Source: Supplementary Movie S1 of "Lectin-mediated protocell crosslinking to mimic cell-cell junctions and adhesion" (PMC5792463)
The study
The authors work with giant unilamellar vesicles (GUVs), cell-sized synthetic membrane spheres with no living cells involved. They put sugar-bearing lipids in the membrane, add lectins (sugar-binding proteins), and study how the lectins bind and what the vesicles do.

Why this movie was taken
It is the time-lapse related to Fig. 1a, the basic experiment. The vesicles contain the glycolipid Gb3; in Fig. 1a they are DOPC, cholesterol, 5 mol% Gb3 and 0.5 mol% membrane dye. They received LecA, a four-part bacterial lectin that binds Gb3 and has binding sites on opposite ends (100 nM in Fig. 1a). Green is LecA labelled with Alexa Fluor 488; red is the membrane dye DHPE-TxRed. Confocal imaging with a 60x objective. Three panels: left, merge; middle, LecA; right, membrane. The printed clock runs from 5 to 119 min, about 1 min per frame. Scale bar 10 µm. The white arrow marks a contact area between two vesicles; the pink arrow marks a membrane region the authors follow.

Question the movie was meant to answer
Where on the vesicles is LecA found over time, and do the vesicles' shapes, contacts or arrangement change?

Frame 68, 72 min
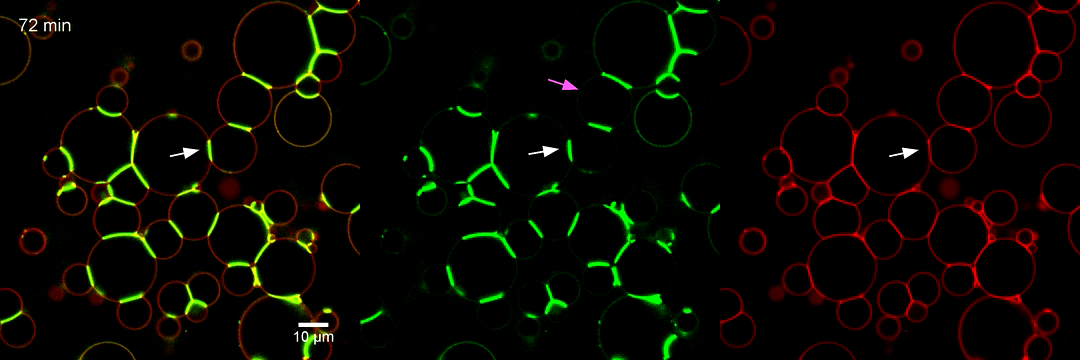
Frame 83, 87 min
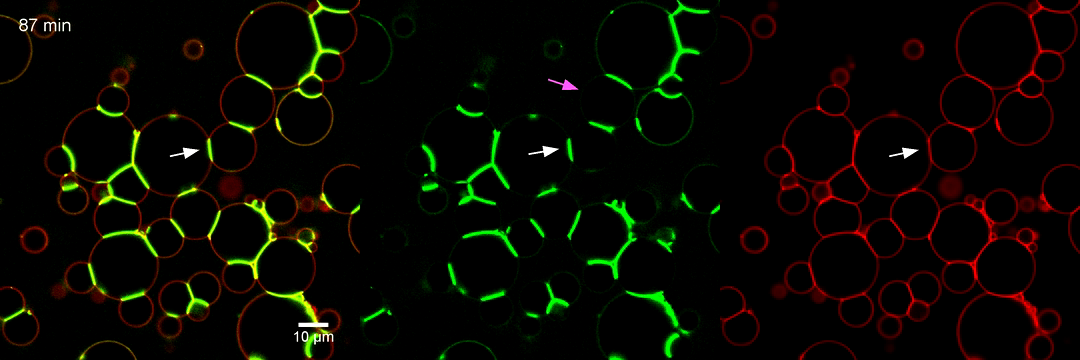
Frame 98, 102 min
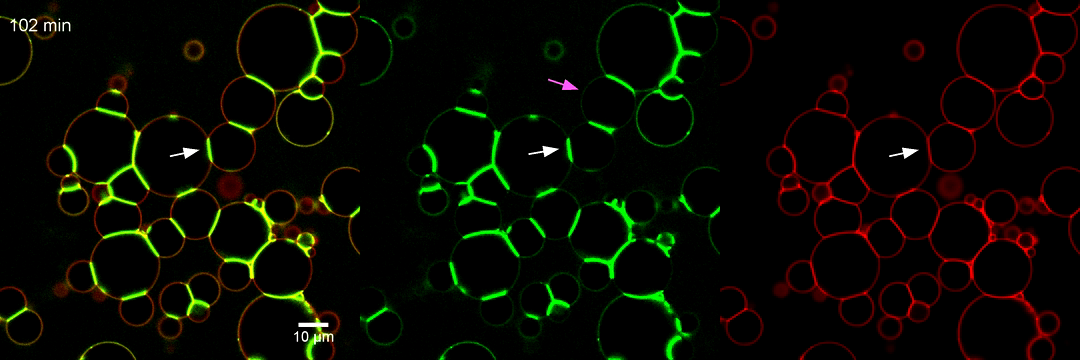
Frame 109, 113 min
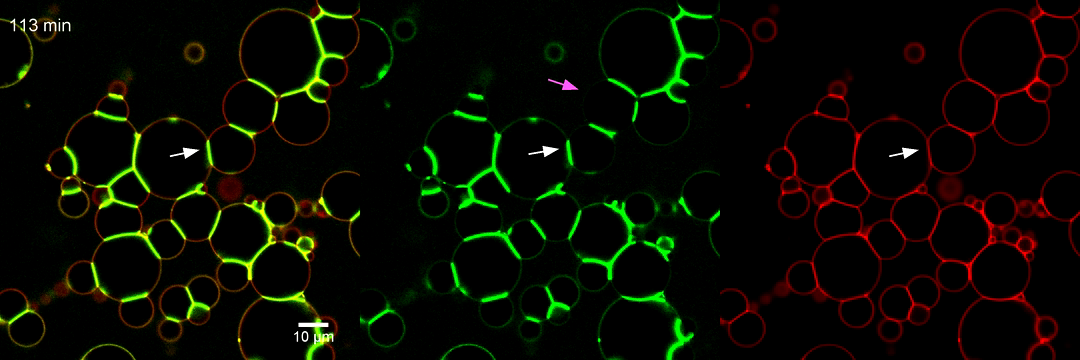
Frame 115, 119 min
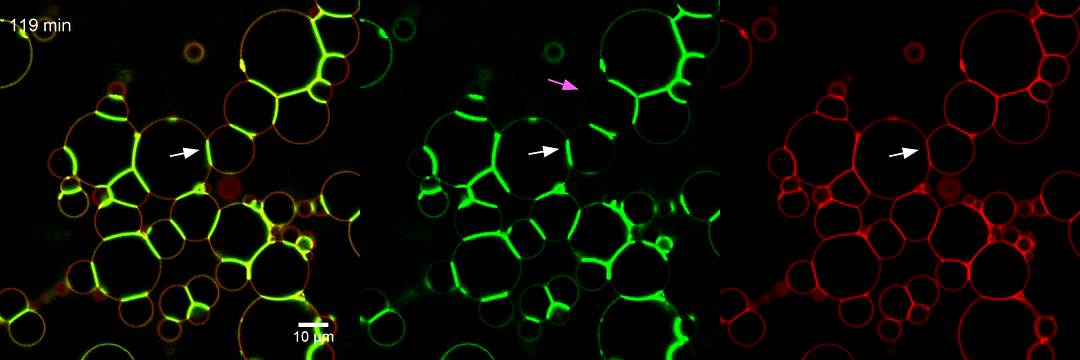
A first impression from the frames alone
Free-rim LecA drains into newly forming contacts, one vesicle at a time and in step with each contact. Seen: the brightest free rim in the cluster persists to 109 min, then falls to about a third as plaques form along two neighbours (110-113 min). The pink-arrow rim falls only once its own contact forms, and both rims stay low to 119 min while the plaques stay bright. Known: LecA is multivalent and Gb3 diffuses in fluid bilayers. Inference: the contact acts as a sink that drains a whole vesicle surface within a minute or two, so a one-sided coat is a reservoir for adhesion. Draining this complete and this local is not predicted by the background, and uniform bleaching would not follow the order of contacts.

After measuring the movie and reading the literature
Lectin leaves free membrane for new vesicle contacts
When artificial vesicles coated with a sugar-binding protein make a new contact, the coat on their free surface thins within two or three minutes while a bright protein-filled contact forms, which the authors already describe for one of these vesicles in this very movie.

The observation is real, and it is already in the paper.

What cannot be tested comes first: this clipped, single-plane movie cannot show that the lectin lost from a rim is the lectin in the new contact, that Gb3 moves with it, or that the coat is a reservoir adhesion needs.

What is seen: free-rim lectin falls quickly in 3 of 3 contact events I measured, and clearly in 5 of 6 partner vesicles. In the reader's event (110-113 min) a coated vesicle closes against the large upper-right vesicle and, a frame later, against the pink-arrow vesicle. The coated rim falls from 206 to 60 display units and the pink-arrow rim from 47 to 16, one frame later. The large vesicle loses about 22%. In a second event (42-44 min) the large left vesicle falls from 47 to 7. In a third (60-62 min) a small free vesicle falls from 106 to 57 as a bright patch forms on it. Membrane dye stays flat, or rises slightly in the second event.

Some measurements went the other way. The large middle vesicle, a partner in the second event, shows no resolved fall. The vesicle at right dims by about 11% without a new contact that I could identify. The small vesicle dims slowly before its contact. Draining is not complete, and two rims refill. The first event involves three vesicles, so 'one vesicle at a time' is too strong. Clipping makes 'a third' a displayed value, not a true ratio.

The best explanation is that LecA on Gb3 moves freely on one membrane and is trapped where it can hold two. The paper's bleaching data show mobility within seconds, and rough diffusion arithmetic gives the right order of time. My conservation estimate is compatible but undecided, because plaques are saturated. Partial release to solution remains possible. Fusion is unlikely, because the contact keeps the dye of two membranes.

The source says so outright. The movie legend reports that the pink-arrow membrane brightens until 111 min, when a new interface forms, and that accumulation there is accompanied by a decrease outside. The main text explains it as lectin that could not enter saturated interfaces moving into the new one. Figures 1 and 3 and S2-S5 and S8 were viewed; none plots the drop. The nearest known paper is therefore the source itself. What I add is numbers, dye controls and more instances, so the interest is low.

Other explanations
1. Global bleaching, laser or gain change: against, most uninvolved rims are stable or brighter in the same frames and the three events fall at different times. <1%. Slow bleaching or exchange could contribute to the unexplained slow decline of the event C vesicle.
2. Focus or vertical movement: the coated vesicle shifts and its radius falls from 27.9 to about 27 px, but TxRed on the same arcs stays at 97%. The event C vesicle keeps position, radius and TxRed. <3%.
3. Release to solution, or loss of a rolling lectin-rich blob: blobs ride on the coated rim at frames 103-108, and a clump is part of the event C patch, but whole free arcs fall, including on the blob-free pink vesicle. Plaque clipping means partial release cannot be excluded. About 7%.
4. Dilution by fusion or lipid exchange: against, the event A contact keeps about two bilayers of TxRed (480 versus about 190 and 226) and all three partner rims fall instead of averaging. <2%.
5. Display scaling: changes the size of the falls, not their occurrence or timing.

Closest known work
Nearest: PMC5792463 (the source; opened). Same movie, same vesicle, same time, same explanation. What is left as new is only numbers, dye controls, further partners and two more events.
PMC4354032 (opened, passages): mobile DNA linkers on adhering GUVs, bridges confined to and brightening the adhesion patch; DNA and temperature control, no contact-by-contact rim draining in the passages read.
PMC12378535 (opened, passages): mobile ligand on a supported bilayer enriches under GUV adhesions; vesicle to substrate.
PMC6182566 (opened, passages): Janus lectin crosslinks GUVs and forms planar interfaces; no rim draining in the passages read.
PMC7297801 (opened by keyword; matches were only in references): LecA and StxB on Gb3 GUVs.

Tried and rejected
Bleaching, focus and dye changes tested with TxRed and uninvolved rims, and rejected for the fast falls. Conservation tried and undecided because plaques are saturated. The first automatic fit of the large upper-right vesicle was wrong and was redone on its free arc. The merge panel was compared with the LecA panel but gave no unclipped copy that I used. Below_pink values at frames 40-44 are spoiled by a bright blob and were not used. 'One vesicle at a time' rejected for event A: three rims fall in one event, though the order within it follows contact by about one frame. 'Complete' draining rejected.

